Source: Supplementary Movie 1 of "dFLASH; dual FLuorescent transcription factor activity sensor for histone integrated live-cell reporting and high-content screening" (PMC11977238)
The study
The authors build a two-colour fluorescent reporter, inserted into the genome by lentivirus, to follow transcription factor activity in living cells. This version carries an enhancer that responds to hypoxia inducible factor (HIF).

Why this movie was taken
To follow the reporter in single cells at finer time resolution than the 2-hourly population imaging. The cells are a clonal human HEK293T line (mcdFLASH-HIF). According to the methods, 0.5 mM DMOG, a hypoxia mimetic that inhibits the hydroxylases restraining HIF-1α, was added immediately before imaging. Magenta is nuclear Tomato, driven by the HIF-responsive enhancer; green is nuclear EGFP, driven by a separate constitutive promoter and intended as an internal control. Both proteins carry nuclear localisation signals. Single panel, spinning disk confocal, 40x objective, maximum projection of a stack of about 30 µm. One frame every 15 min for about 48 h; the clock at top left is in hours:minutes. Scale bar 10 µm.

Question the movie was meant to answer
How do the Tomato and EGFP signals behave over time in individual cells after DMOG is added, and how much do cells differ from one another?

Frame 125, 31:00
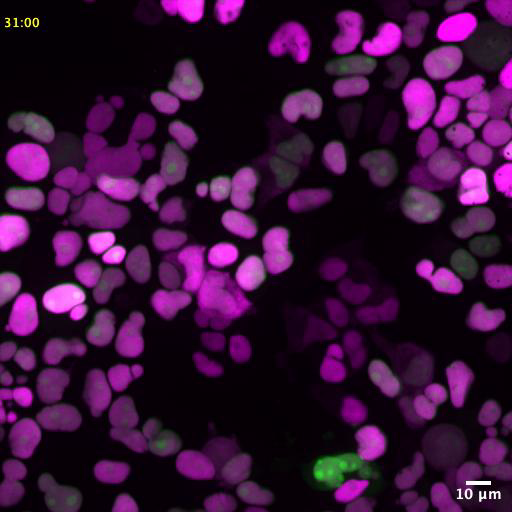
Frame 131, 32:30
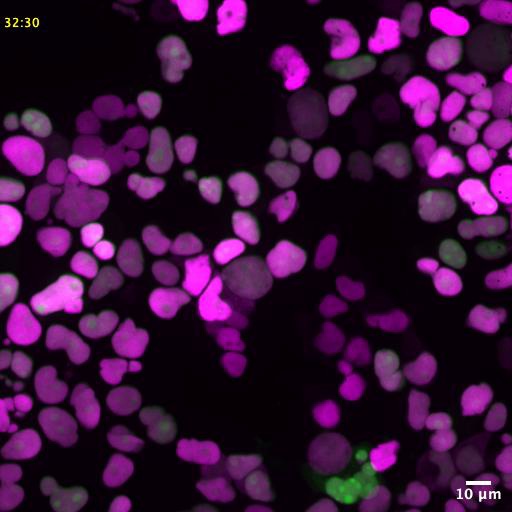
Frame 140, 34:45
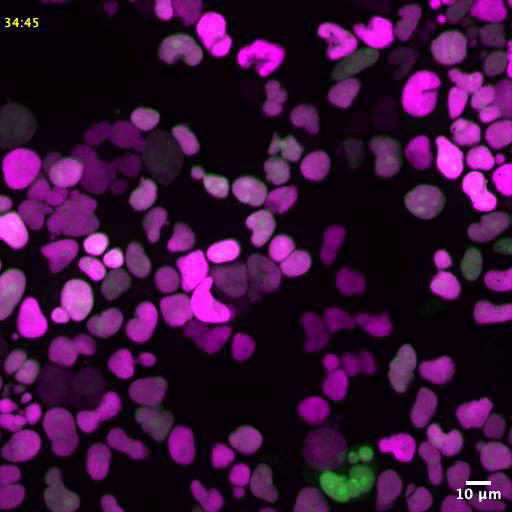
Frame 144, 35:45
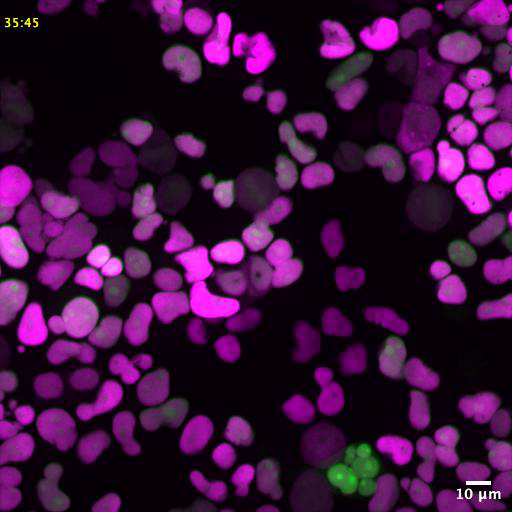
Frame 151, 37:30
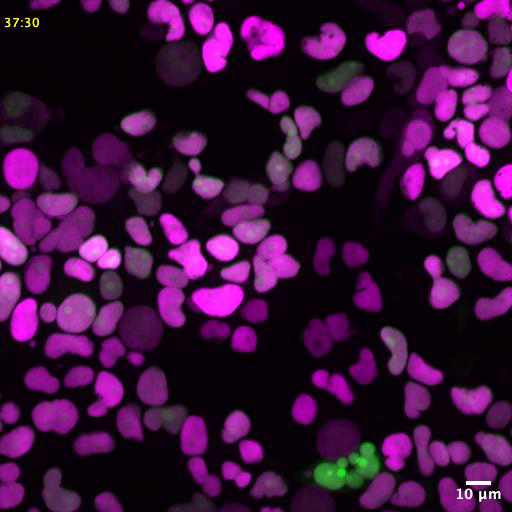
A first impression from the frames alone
Delayed mitosis strips cells of EGFP but leaves Tomato. Seen: long-rounded cells lose most EGFP over hours, about three quarters in one, while Tomato changes little. Established: transcription is largely silenced in mitosis, so a short-lived protein decays and a stable one persists. Inference: the EGFP control has a much shorter lifetime than Tomato, or bleaches faster when not replaced. The two reporters therefore integrate over different times, and their ratio partly reads cell-cycle state. The same asymmetry would make a mitotic-delay signature detectable in screens.

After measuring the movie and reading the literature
Cells stuck in division lose green, keep red
In five of five measurable cells that stayed rounded for hours late in the movie, the green "control" protein fell by about three quarters while the red one barely changed, most likely because the green protein was built to be short-lived and is not replaced during division.

First, what could not be tested. There is no translation chase, no second light dose, no mitotic marker and no untreated movie. The loss is seen; its cause is inferred.

When these HEK293T cells round up, Tomato and EGFP drop together to about half in 5 of 5 measured late cells, as expected when nuclear proteins spread through the cell. Over the next 4.5-7 h EGFP falls to 19-27% in 5 of 5, while Tomato stays within about 13% of its starting value. An earlier cell and the giant left-edge cell fall in the same direction, making 7 of 7, but the earlier one is slower (half-life 4.1 h) and the giant one is near the display floor. Fitted half-lives in the five are 1.9-3.5 h; clipped black could make them 3-6 h.

Of 128 interphase nuclei tracked over matched 6 h windows, none lost EGFP faster than 20% per hour. Drift or a field-wide loss of green is therefore excluded. Bleaching is not, because interphase synthesis could hide it. Some measurements limit the claim. Tomato drifts down slightly in two cells, the untracked interphase population loses about 3% per hour, and one swelling round cell with nucleolus-like spots loses both colours, so EGFP loss alone does not mark mitosis.

The likely reason was built in. The paper names the control d2EGFP, and the authors told referees that it has a PEST tag, turns over in about 2 h, and that Tomato is more stable. I found no text or plot on EGFP in mitosis in Figs 1-3, Supp Fig 6 or the passages read. Figs 4-7 and the other supplementary figures were not opened.

Whether transcription, translation or faster turnover is responsible remains open. Messenger RNAs are reported to be stabilised and translation partly attenuated in mitotic arrest. An immediate stop would give no lag, but 2 of 5 cells fall more slowly at first, so I do not claim it.

The practical point is narrow. In these five cells the displayed Tomato/EGFP ratio rises about 3.6 to 5 fold with little change in Tomato; a hidden black offset would make this nearer twofold. An effect on screens, or of normal mitosis (one division, 1 of 2 daughters recovering), is untested. The nearest opened precedent is TransTimer, where short-lived GFP dips about 8% with division while RFP stays flat. What is new is the deeper loss in five human cells in which GFP serves as the control. Movie 2 had no usable cell.

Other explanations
1. Bleaching of unreplaced EGFP. For: light dose never varies, and synthesis could hide bleaching in interphase, so the 128 control tracks do not exclude it. Against: a documented PEST tag suffices. About 10% as main cause.
2. Dilution or focus. For: both colours halve at rounding. Against: in 5 of 5 cells Tomato then changes little while EGFP falls. Under 2%.
3. Dying or stressed cells. For: L loses both colours; P ends abnormally. Against: the 5 measured cells keep Tomato and show the shared step; no viability marker exists. About 5%.
4. Display clipping or colour compression. For: EGFP reaches the floor in B and late in C-E. Against: A, C and F start at 13-22 levels and decay smoothly. It changes rate and depth, not direction. About 3%.
5. DMOG or HIF acting on EGFP. Against: interphase neighbours in the same dish are near flat; no untreated movie exists. Under 3%.

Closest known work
Nearest opened: PMC6660218 (TransTimer, passages). Same: about 2 h GFP paired with stable RFP; in dividing fly neuroblasts GFP oscillates about 8% while RFP is flat. Differs: one promoter for both, fly tissue, normal division, read as Notch activity. Left as new: a fall to 19-27% in 5 human cells during long rounding, in a reporter where GFP is the denominator.
PMC11977238 (source, passages): same construct, lifetimes stated; mitotic loss not found.
PMC13187299 (passages): little transcription, stabilised mRNA and partly attenuated translation in mitotic arrest; not this reporter.
PMC3006339 (passages): transcription silenced, translation attenuated in arrest; EGFP-cyclin B1 decay, a regulated substrate.
PMC4547851 (passages): short-lived luciferase and promoter noise; not mitotic.
Abstracts only: PMC6120658 and PMC4868679 (Mcl-1 loss in long mitosis); PMC4632289 (d2EGFP from a CMV promoter is sensitive to hypoxia-like treatment).

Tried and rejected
Automatic circle detection in both movies: many hits were interphase nuclei, so I used hand-seeded tracks; selection was therefore not blind. B not fitted (floor). L not mitotic. Cell H, one ordinary mitosis of roughly 2 h: circle tracking failed; by nucleus tracking G/R was about 0.24 in the mother and 0.15 and 0.18 in the daughters, and EGFP recovered in 1 of 2. This does not establish an effect of normal mitosis. My earlier statement of "no clear lag" is withdrawn: 2 of 5 cells speak against it. No usable cell in Movie 2.

